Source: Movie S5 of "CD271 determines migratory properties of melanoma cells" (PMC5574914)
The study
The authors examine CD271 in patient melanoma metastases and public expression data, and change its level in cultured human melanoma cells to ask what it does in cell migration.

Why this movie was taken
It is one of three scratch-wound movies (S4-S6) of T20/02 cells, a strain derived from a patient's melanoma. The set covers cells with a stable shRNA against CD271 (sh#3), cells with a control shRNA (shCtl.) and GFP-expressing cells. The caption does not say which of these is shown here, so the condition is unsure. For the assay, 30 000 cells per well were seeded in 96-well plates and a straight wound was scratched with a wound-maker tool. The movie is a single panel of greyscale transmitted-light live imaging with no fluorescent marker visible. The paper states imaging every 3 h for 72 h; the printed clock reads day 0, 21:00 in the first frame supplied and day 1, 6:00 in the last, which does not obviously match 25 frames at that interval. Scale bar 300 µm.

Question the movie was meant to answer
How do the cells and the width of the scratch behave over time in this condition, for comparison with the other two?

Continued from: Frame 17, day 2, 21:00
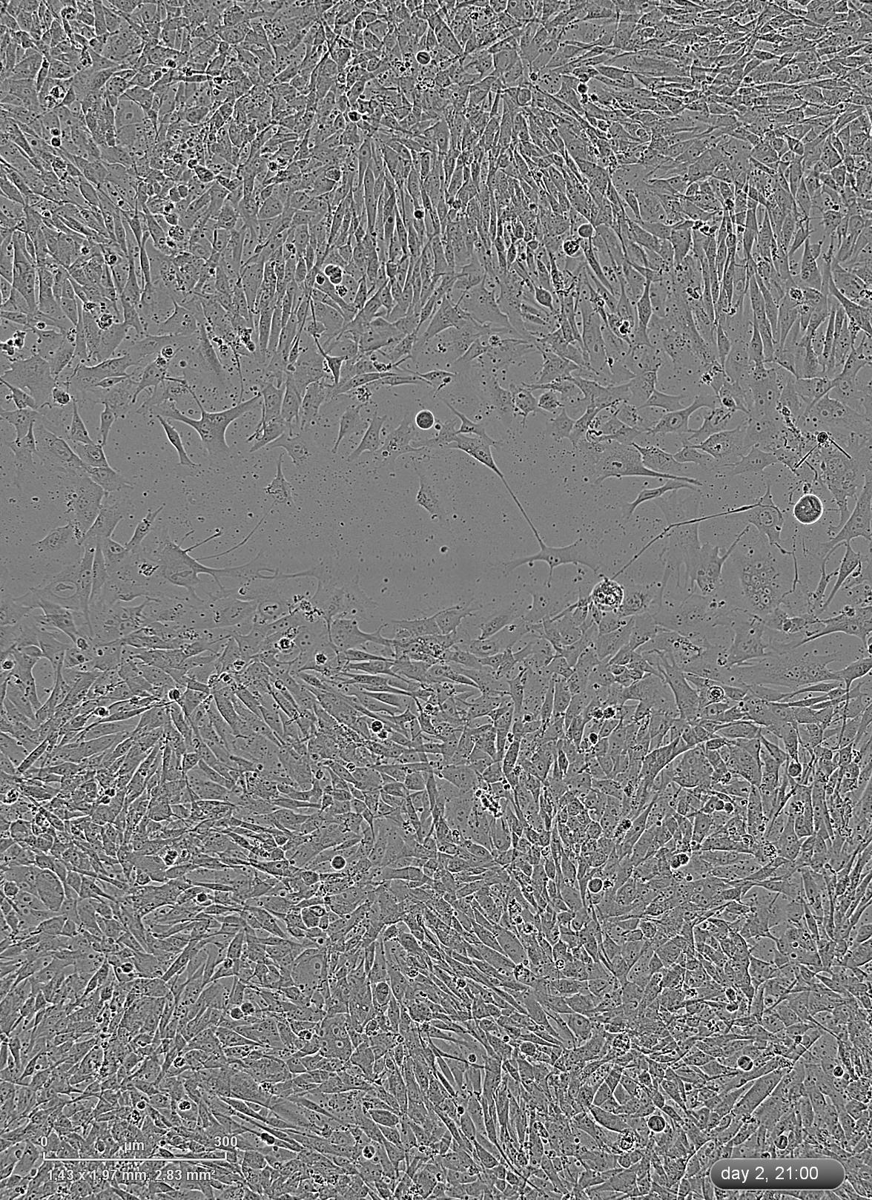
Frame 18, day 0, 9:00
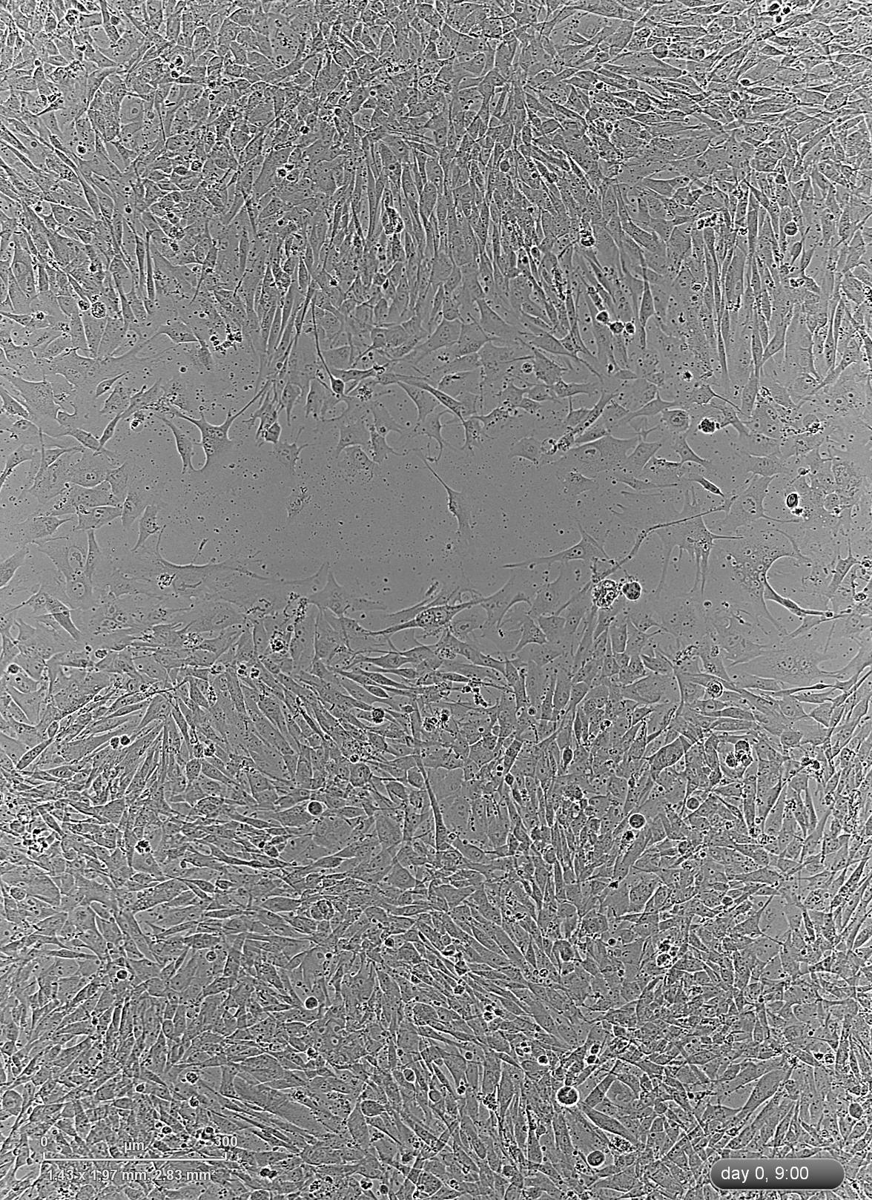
The melanoma cells advance only slightly in this step, and loose chains bridge the wound a little more widely. The central bare strip between the leading cells narrows from about 260 to about 220 µm, with small gains on both sides as flat cells spread from the lower edge and the upper leaders are backed by neighbours. The denser layers still lag, so this remains individual infiltration. The clock restarts at day 0, 9:00, but the cells have changed no more than in an ordinary 3 h interval, so about 3 h have passed, not the 12 h the time of day would suggest.

The single-cell bridge is gone. A spindle cell with a tail toward the upper side sits mid-gap; it may be the short mid-gap cell of 3 h earlier, some 55 µm away, or the former bridge leader about 100 µm away. The strand beside the granular ball barely moves although the broad cell that drew it out has rounded up, fitting an anchored remnant better than a migrating cell.

A second granular body joins that ball, and the large round body is replaced by a small dense one with a fragment, which favours death over mitosis. A giant cell with a cluster of about ten nucleus-like bodies, already flat here 3 h earlier, now has a concave edge beside a slender curved cell.

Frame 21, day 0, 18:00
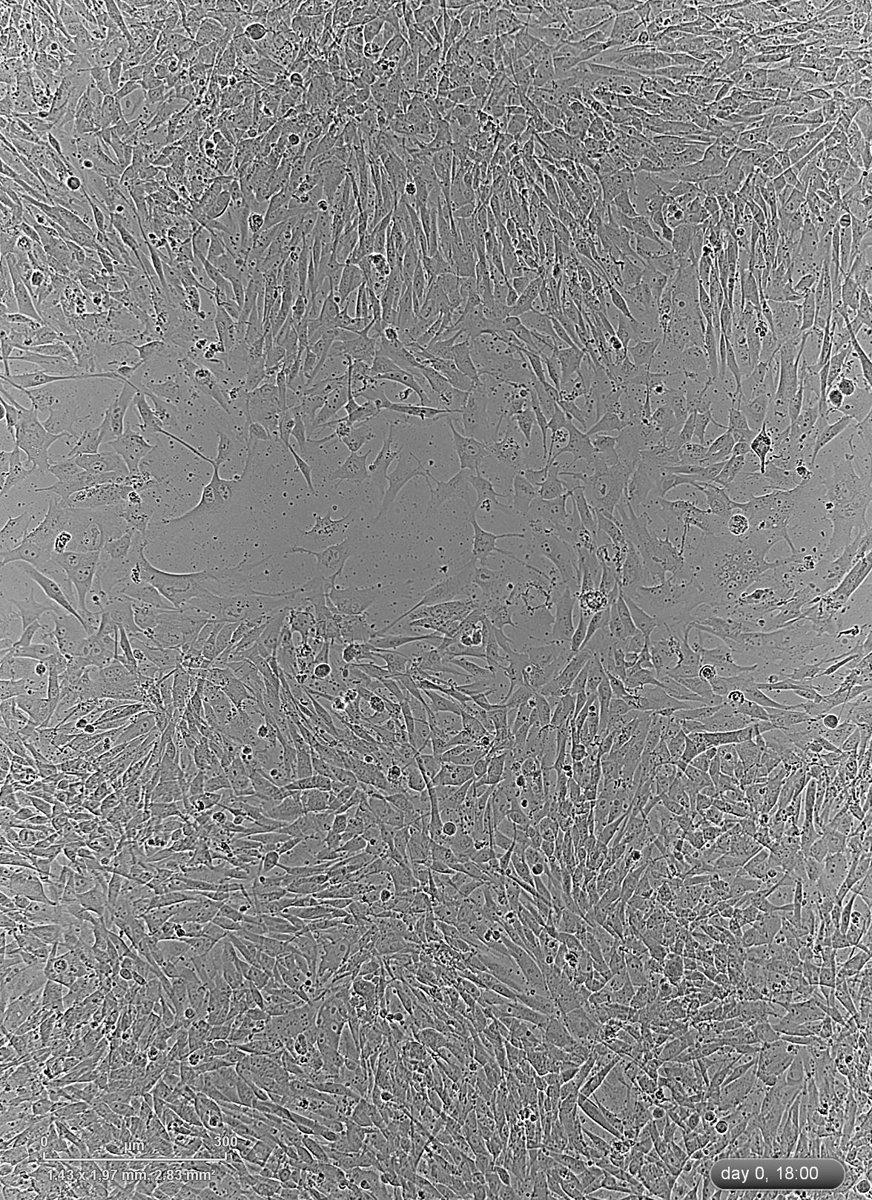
The melanoma cells have now bridged the centre of the wound, leaving an irregular bare pocket roughly 400-500 µm long and up to 150-200 µm across. They close it mostly from one end: much of the pocket is still open at 15:00, but by 18:00 a chain of multipolar cells links both margins where the lone spindle cell had been, and others pack in beside it. The opposite end stalls. Broad cells there keep smooth, concave edges between anchored tips, probably contractile actin arcs under tension rather than protruding lamellipodia.

The dense layers still gain little, so motility and perhaps division fill the front. Rounded pairs appear at 15:00 and 18:00, but unlike the earlier mirror-image pair, their daughters cannot be followed through to spreading.

The long strand fragments and disappears, as expected of a tail left behind by a lost cell, while the granular ball stays within about 30 µm of its place, so its own adhesions or its neighbours probably hold it. The giant cell loses its concave outline and lies flat around its cluster of nucleus-like bodies, suggesting respreading, though degeneration is possible.

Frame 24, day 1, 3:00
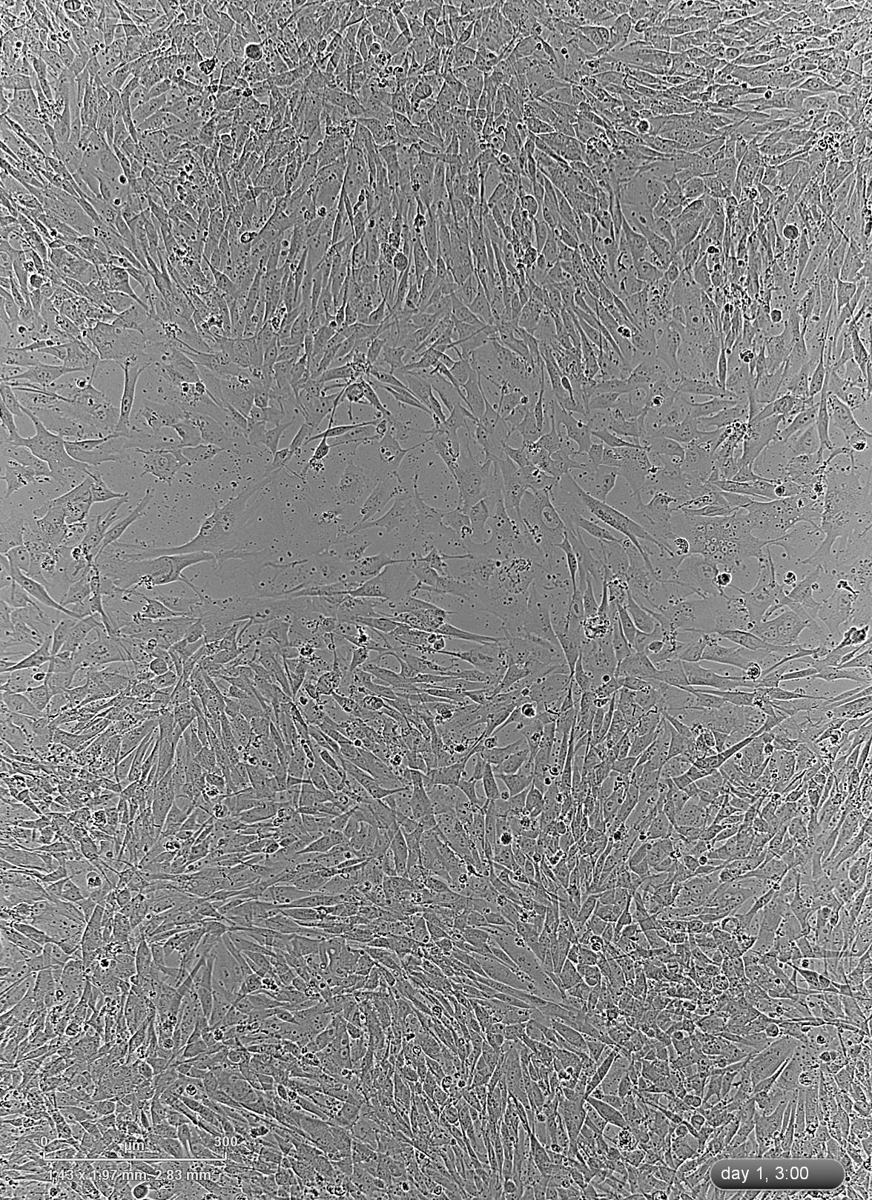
The melanoma cells continue to close the wound from its bridged end, while the remaining central pocket shrinks slowly to roughly 250 µm long and 100-150 µm across. Flat and multipolar cells pack in beside the chain that joined the margins. Along the lower edge, cells elongate parallel to the gap, so their traction probably runs mostly sideways rather than across it.

At the stalled end, the smooth concave edges largely disappear. A broad cell with two nuclei moves little but probably already spreads a thin fan toward the upper side at 21:00, while its long process is still attached; by 0:00 the process is gone and by 3:00 the fan is broad. Protrusion thus seems to begin before rear release, as if the new front pulled the old tether free. A second opening, about 150 µm wide, remains on the other side of this cell, so it stands between two gaps.

Far behind the front, cells keep reshaping and changing neighbours. Dark, long spindle cells cross others, probably crawling over them, which suggests weak contact inhibition. The giant cell stays flat around its cluster of nucleus-like bodies, making respreading likelier than degeneration. Round bodies appear and vanish without traceable daughters, so the contribution of division here remains unknown.

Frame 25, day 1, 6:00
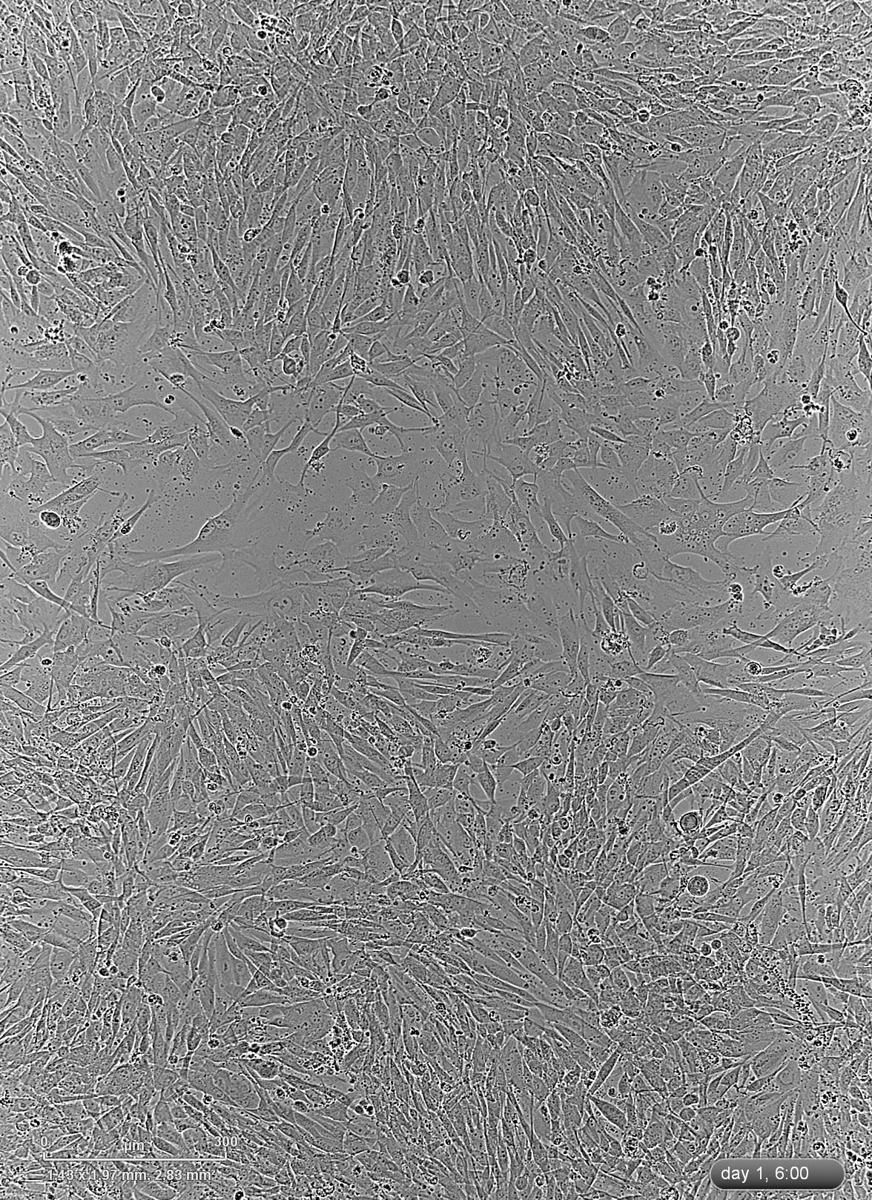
The melanoma cells leave the wound nearly but not fully closed: the central pocket shrinks only slightly, to roughly 180-200 µm long and 130 µm across, and a second opening of comparable size persists on the other side of the broad cell at the stalled end. Multipolar cells at the bridged end continue to fill in, while that broad cell keeps its fan toward the upper side but hardly advances. The wound zone remains much sparser than the layers behind it, so bridging has not restored an even mat.

The giant cell appears to draw back from its flat shape into long arms with concave edges, probably through renewed actomyosin tension, which further weakens the degeneration idea. The granular ball shifts by some 40 µm, so it is less firmly attached than I suggested and may be carried by moving neighbours.

Well behind the lower front, two round cells about 35 µm across appear roughly 100 µm apart. They could be large cells entering mitosis or swelling before death; no division is seen. Linking this slow, individual infiltration to CD271 requires the companion movies.

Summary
These melanoma cells cross the scratch mainly as loosely connected individuals: scouts extend protrusions, attach, reshape and often turn, while others fill in behind. At day 0, 21:00 the wound was about 700 µm wide between patchy, clumped layers. Cells spread into a mat within hours, leaving roughly 600 µm by day 1, 6:00 and 500-550 µm by day 1, 21:00. By day 2, 15:00 sparse chains bridged the wound near both ends of the imaged strip, although the central dense layers had hardly moved. The clock then restarts, but the change across that step matches an ordinary 3 h interval, so the run lasts about 72 h. The central bare strip was about 220 µm wide just after the restart (day 0, 9:00), chains bridged the centre by day 0, 18:00, and two openings, one about 180-200 by 130 µm, remained at day 1, 6:00. Actin protrusion, integrin traction and slow rear release probably drove this. One scout probably divided at the front between day 2, 9:00 and 12:00, and several cells probably died, but neither rate was measured.

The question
In this condition the wound nearly closes, slowly and unevenly, through scattered cells that meet and fill in rather than through advancing sheets. Width depends on definition: leaders crossed long before the dense layers approached each other, and the early overlay misplaced edges. Division contributes, so closure is not a pure measure of migration. The companion movies differ clearly. In S4, with the same clock restart, a confluent layer advances with few scouts and its gap falls only from about 800 to 490 µm. S6 shows fluorescent, presumably GFP-expressing cells infiltrating loosely, as here. CD271 knockdown reduced wound entry in other melanoma experiments (PMC7564075) and made patient-derived cells less spindle-shaped (PMC4010406), so S4 is probably the knockdown and this movie the control shRNA. That is an inference: conditions are unlabelled, starting densities differ, and each is one well.

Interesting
1. Cells at the two margins align differently. From about day 1, 9:00 the upper layer lies nearly perpendicular to the wound, increasingly so, while the lower layer lies along it until its alignment fades during day 2; more scouts come from above. Alignment may steer entry; the pattern is clear, but cause is unproven and one well may be chance. Test by measuring orientation and front speed across replicate wells, and on grooved substrates.

2. Leaders seem held back by their rears. The projecting lower cell stalled with long fibres around day 2, 15:00, and a mid-gap cell carrying a tail of about 100 µm had lost it by day 2, 21:00. A broad cell late in the movie probably began a new fan before losing its process. I am moderately confident that slow adhesion turnover limits speed. Test with minute-scale imaging of labelled paxillin and actin, with inhibition of ROCK or calpain.

3. A giant cell with about ten nucleus-like bodies stayed spread and drifted roughly 250 µm over the last 39 h, changing between flat and concave-edged shapes. It is probably a viable multinucleate cell. Test with nuclear and membrane labels, a death dye and lineage tracking.

